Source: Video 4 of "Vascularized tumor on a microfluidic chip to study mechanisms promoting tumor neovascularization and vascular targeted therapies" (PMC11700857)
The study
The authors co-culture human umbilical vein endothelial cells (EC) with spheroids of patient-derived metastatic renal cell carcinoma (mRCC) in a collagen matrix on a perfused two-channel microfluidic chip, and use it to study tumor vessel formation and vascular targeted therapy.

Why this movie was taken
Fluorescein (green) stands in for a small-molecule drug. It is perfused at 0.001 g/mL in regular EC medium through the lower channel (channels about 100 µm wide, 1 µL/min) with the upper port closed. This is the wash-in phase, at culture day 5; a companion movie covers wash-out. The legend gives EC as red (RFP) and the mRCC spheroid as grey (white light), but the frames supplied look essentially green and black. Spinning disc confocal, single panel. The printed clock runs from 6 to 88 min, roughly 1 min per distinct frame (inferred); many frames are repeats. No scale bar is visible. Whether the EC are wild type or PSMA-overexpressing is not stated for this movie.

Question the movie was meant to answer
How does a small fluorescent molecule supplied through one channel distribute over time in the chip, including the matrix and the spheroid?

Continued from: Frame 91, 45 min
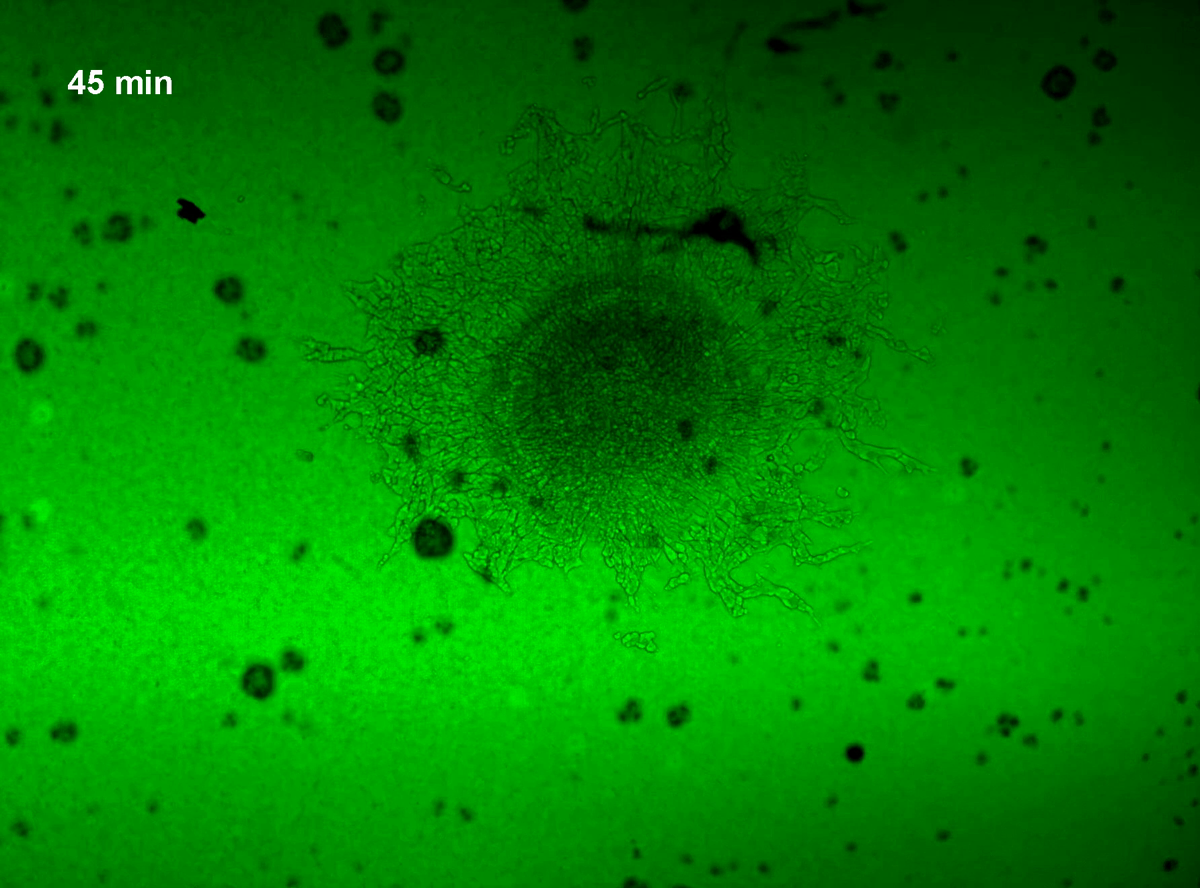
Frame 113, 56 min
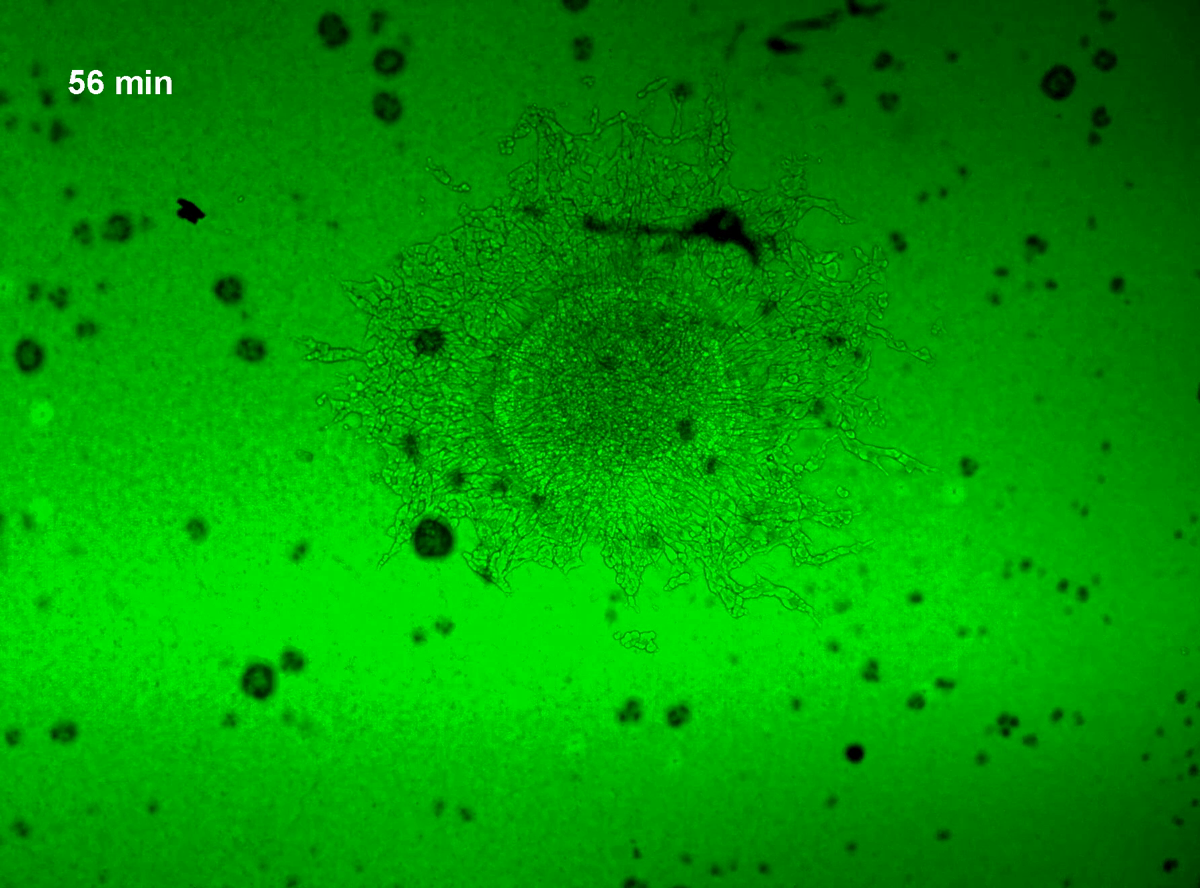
Fluorescein is now equilibrating between the matrix and the spheroid, whose tissue is catching up with the collagen around it. The spheroid brightens gradually over these 11 minutes, and its contrast with flanking matrix shrinks more than overlying dye in an evenly brightening gel would readily explain. This further supports penetration between tumor cells. The near half and flanks lead, while the centre and far half remain dimmest, consistent with diffusion inward through narrow, winding spaces. The far half still brightens, so any acidic dimming there does not mask arriving dye.

A bright, grainy rim has emerged just inside a darker ring at the spheroid's edge. Dye pooled between loosely packed outer cells could produce it, as could cellular uptake or refraction at the curved margin; these frames cannot separate them.

Upper-side matrix gains dye more slowly, and the supply band has broadened and looks nearly saturated, hiding any further rise there. Strands and gel-embedded bodies hold position, with no visible growth.

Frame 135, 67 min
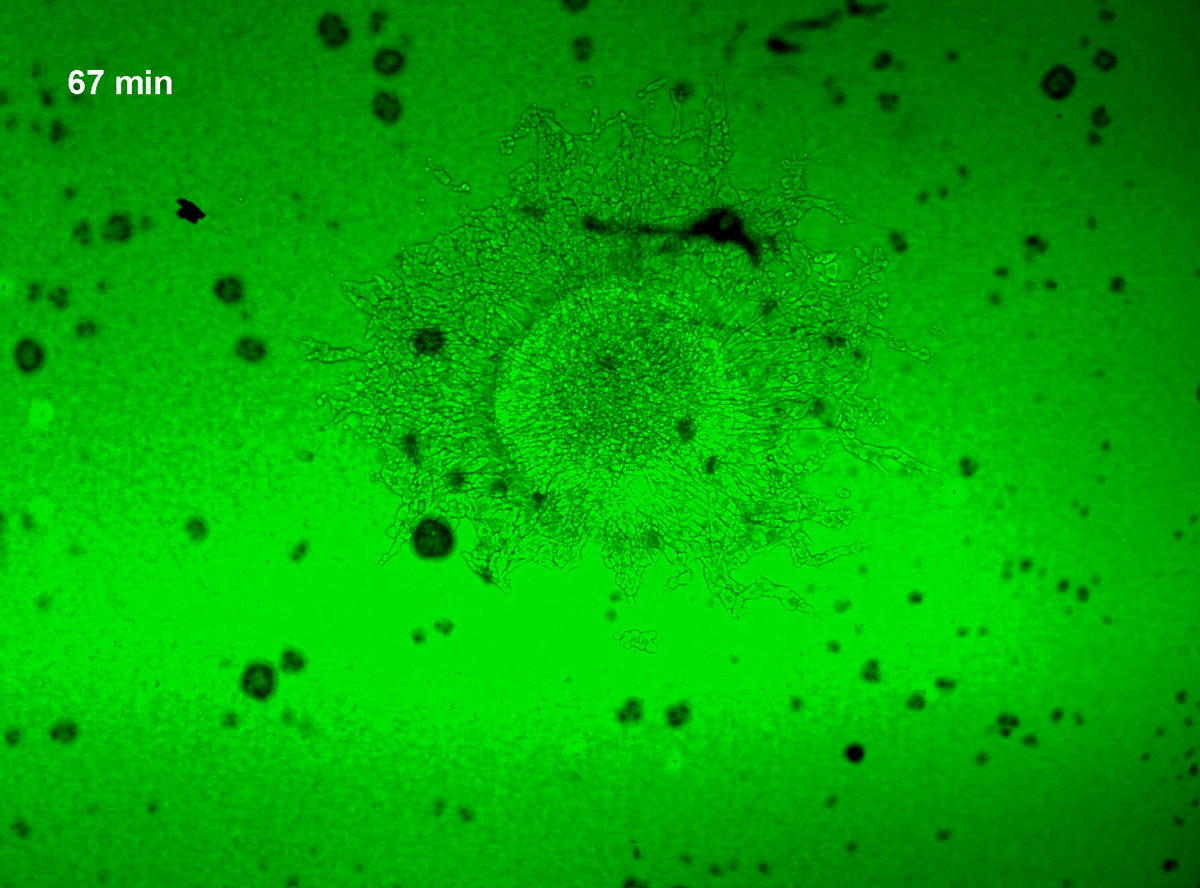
The spheroid is still taking up fluorescein faster than the surrounding collagen, which has slowed but not levelled off. Over these 11 minutes spheroid tissue brightens by about a quarter and the dim zone shrinks toward the centre. Open collagen gains less than a tenth on the upstream flank, where it starts brightest, and about a fifth toward the downstream and upper sides. Overlying dye therefore cannot easily explain the spheroid's rise. Inward diffusion between packed tumor cells still fits, with the core lagging.

The grainy rim has widened into a broad band that now outshines the adjacent zone of invading strands, but on the upstream flank it only roughly matches the open collagen at the same distance from the supply. Its brightness therefore shows near-equilibration, not accumulation above the outside level. Near-equality is still informative: if packed cells excluded dye, their narrow spaces should leave the tissue dimmer than open gel. Some dye may therefore be entering cells, so my earlier assumption of exclusion may not hold throughout the spheroid, although out-of-focus dye could add to the signal.

Strands and most gel-embedded bodies stay dark or outlined and in place. The near-saturated supply band hides further loading.

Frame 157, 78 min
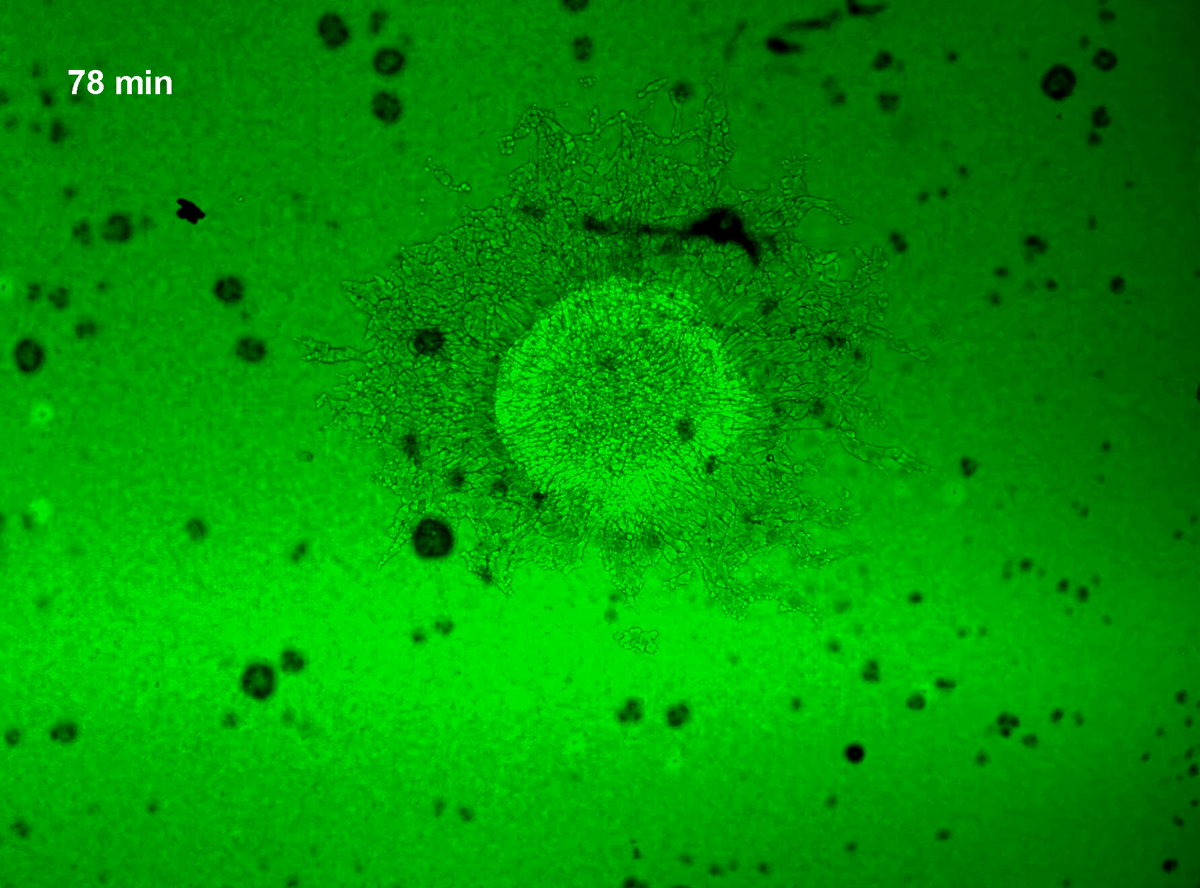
The spheroid is now holding most of its fluorescein while the surrounding collagen loses it. A third, smaller one-sided push carried dye toward the upper channel at 69 to 70 min and reversed within a minute. Collagen then lost about a third of its signal on the downstream flank and a fifth upstream, while collagen on the opposite side of the supply band hardly changed. This resembles the earlier retreat and points to another inflow of dye-poor fluid from the upper-channel side. This time the supply band also dims and narrows, suggesting weaker supply; the cause is not visible.

The spheroid gained dye until about 70 to 72 min and has since lost only a few percent, most of it from its outermost edge, so most of that edge now outshines the adjacent matrix. A field-wide loss of illumination or bleaching would not spare it, and overlying dye should have faded with the gel. Slow exchange through packed tissue could trap dye this way; cellular uptake or binding is possible but not required. The core remains dimmer than the rim. The zone of invading strands dims along with the open gel, so it does not retain dye comparably; strand shapes and positions appear unchanged.

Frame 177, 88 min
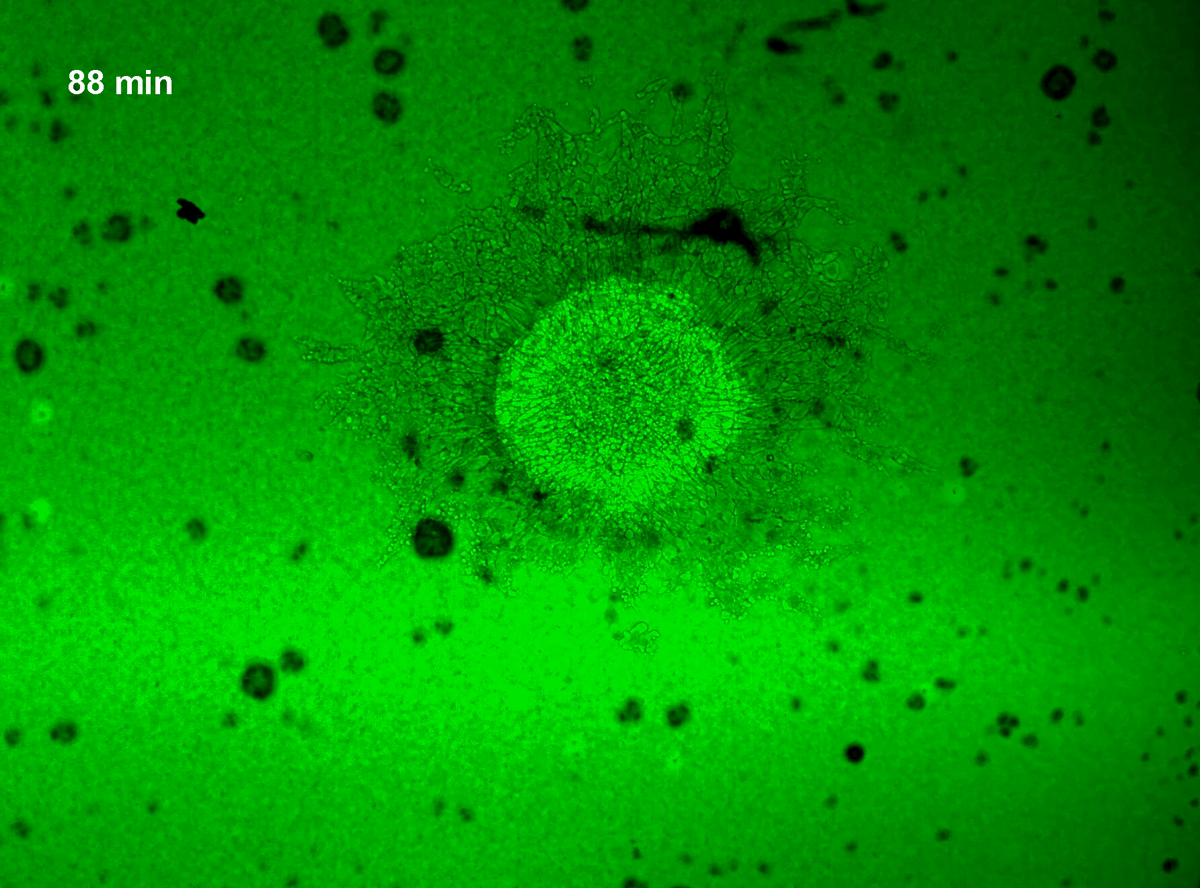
The spheroid is keeping its fluorescein while the collagen around it has nearly stopped draining. Most of the matrix loss was over by about 80 min; since then open collagen beside the spheroid has dimmed by only a few percent, with the clearest loss at the upper, downstream side. The supply band is essentially steady, so weaker supply and inflow of dye-poor fluid have probably settled into a new balance, without the fast reversals seen earlier.

The spheroid's overall signal is unchanged to within about 1%. Its outermost edge dims slightly while the zone around the centre brightens by 1 to 2%, so rim and core are evening out. That pattern is what slow exchange through packed tissue predicts: dye leaks from the surface and still spreads inward. Continued uptake or binding by cells is not needed to explain it, although it cannot be excluded. The compact tissue now outshines nearly all the gel except the supply band.

The collar of radiating cells directly around the spheroid darkens by about a tenth, more than the open gel and even on the side facing the steady supply band. Its looser tissue probably exchanges dye readily, but why it loses more than the collagen is unclear. Retention therefore seems tied to the compact mass, through packing, thickness or cell state; washout would help separate these. The strands and embedded bodies have not visibly moved.

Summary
A small dye supplied by one channel reaches the tumor in two steps: transport through porous collagen, then slower exchange with packed tumor tissue. Fluorescein first appeared at 4 to 5 min, formed only a faint band near the supply side at 6 min, and by 18 min bathed much of the collagen around a still-black spheroid. Seepage evidently supplemented diffusion. Dye leapt toward the upper channel in one-sided pushes at 15 to 16 min, 34 to 35 min and, weakly, 69 to 70 min. It was swept back across the supply band between about 22 and 29 min and had returned by 35 min. From 35 to 56 min, dye filled nearly all the visible gel and the spheroid brightened, near half first and far half last. Arriving dye also outlined strands radiating all around it, probably invading tumor cells or endothelial sprouts.

After 70 min the gel lost dye until about 80 min, most on the upper, downstream side, then nearly steadied, while the spheroid kept all but a few percent of its peak signal. By 88 min the compact mass outshone nearly all the gel except the supply band. Strands and most embedded bodies stayed in place, so the main changes were in solute, not tissue.

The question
The movie answers this partly. Distribution through the matrix is clear: dye spreads from the supply side (6 and 18 min), reaches the far side later (35 and 56 min), and keeps a gradient rather than becoming uniform. The spheroid delays entry but does not prevent it, lagging at 18 and 35 min, roughly matching the upstream open gel by 67 min, and exceeding most of the gel at 88 min because the gel had drained. Retained signal against dimmer surroundings makes simple overlying dye unlikely. The frames cannot show whether dye is inside cells or between them. Endothelium cannot be identified, so delivery through vessels remains untested. Saturation, unsteady flow and the missing scale bar prevent reliable concentrations or diffusion rates.

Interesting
First, the compact spheroid retains dye while the gel drains (70 to 88 min). Slow exchange through packed tissue is enough to explain this, since signal did not keep rising as outside dye fell. The companion wash-out agrees: from 90 min, collagen beside the spheroid lost about half its displayed signal in some 3 min and the spheroid in about 20 min, edge before centre, so the dye is releasable. Uptake could still contribute. Organic anion transporters OAT1 and OAT3 carry fluorescein with micromolar affinity [PMC4779111], but their expression is reduced in many renal carcinomas [PMC9563088], and the roughly 3 mM dye used here should saturate them. I am confident of the retention and only weakly inclined to uptake; a membrane marker, probenecid and an inert dye such as dextran would help.

Second, the invading zone is dimmer than open gel throughout once dye surrounds it, and its innermost collar darkens further by 88 min. Loosely packed cells may exclude dye and occupy volume, or tumor cells may acidify their surroundings, which dims fluorescein. The difference is clear, but acidification is a guess. A pH-insensitive dye alongside a ratiometric pH probe would distinguish these.

Third, dye jumped, retreated and returned within minutes (15 to 16, 22 to 35 and 69 to 80 min), suggesting changing interstitial flow between the channels despite the closed port. During the first retreat collagen on the opposite side of the band brightened, and each jump was confined mainly to the spheroid side, so I am fairly confident that neither steady diffusion nor illumination explains them. Inlet pressure recordings and tracer beads or photobleaching in the gel would test it; such flow could affect drug delivery and invasion.

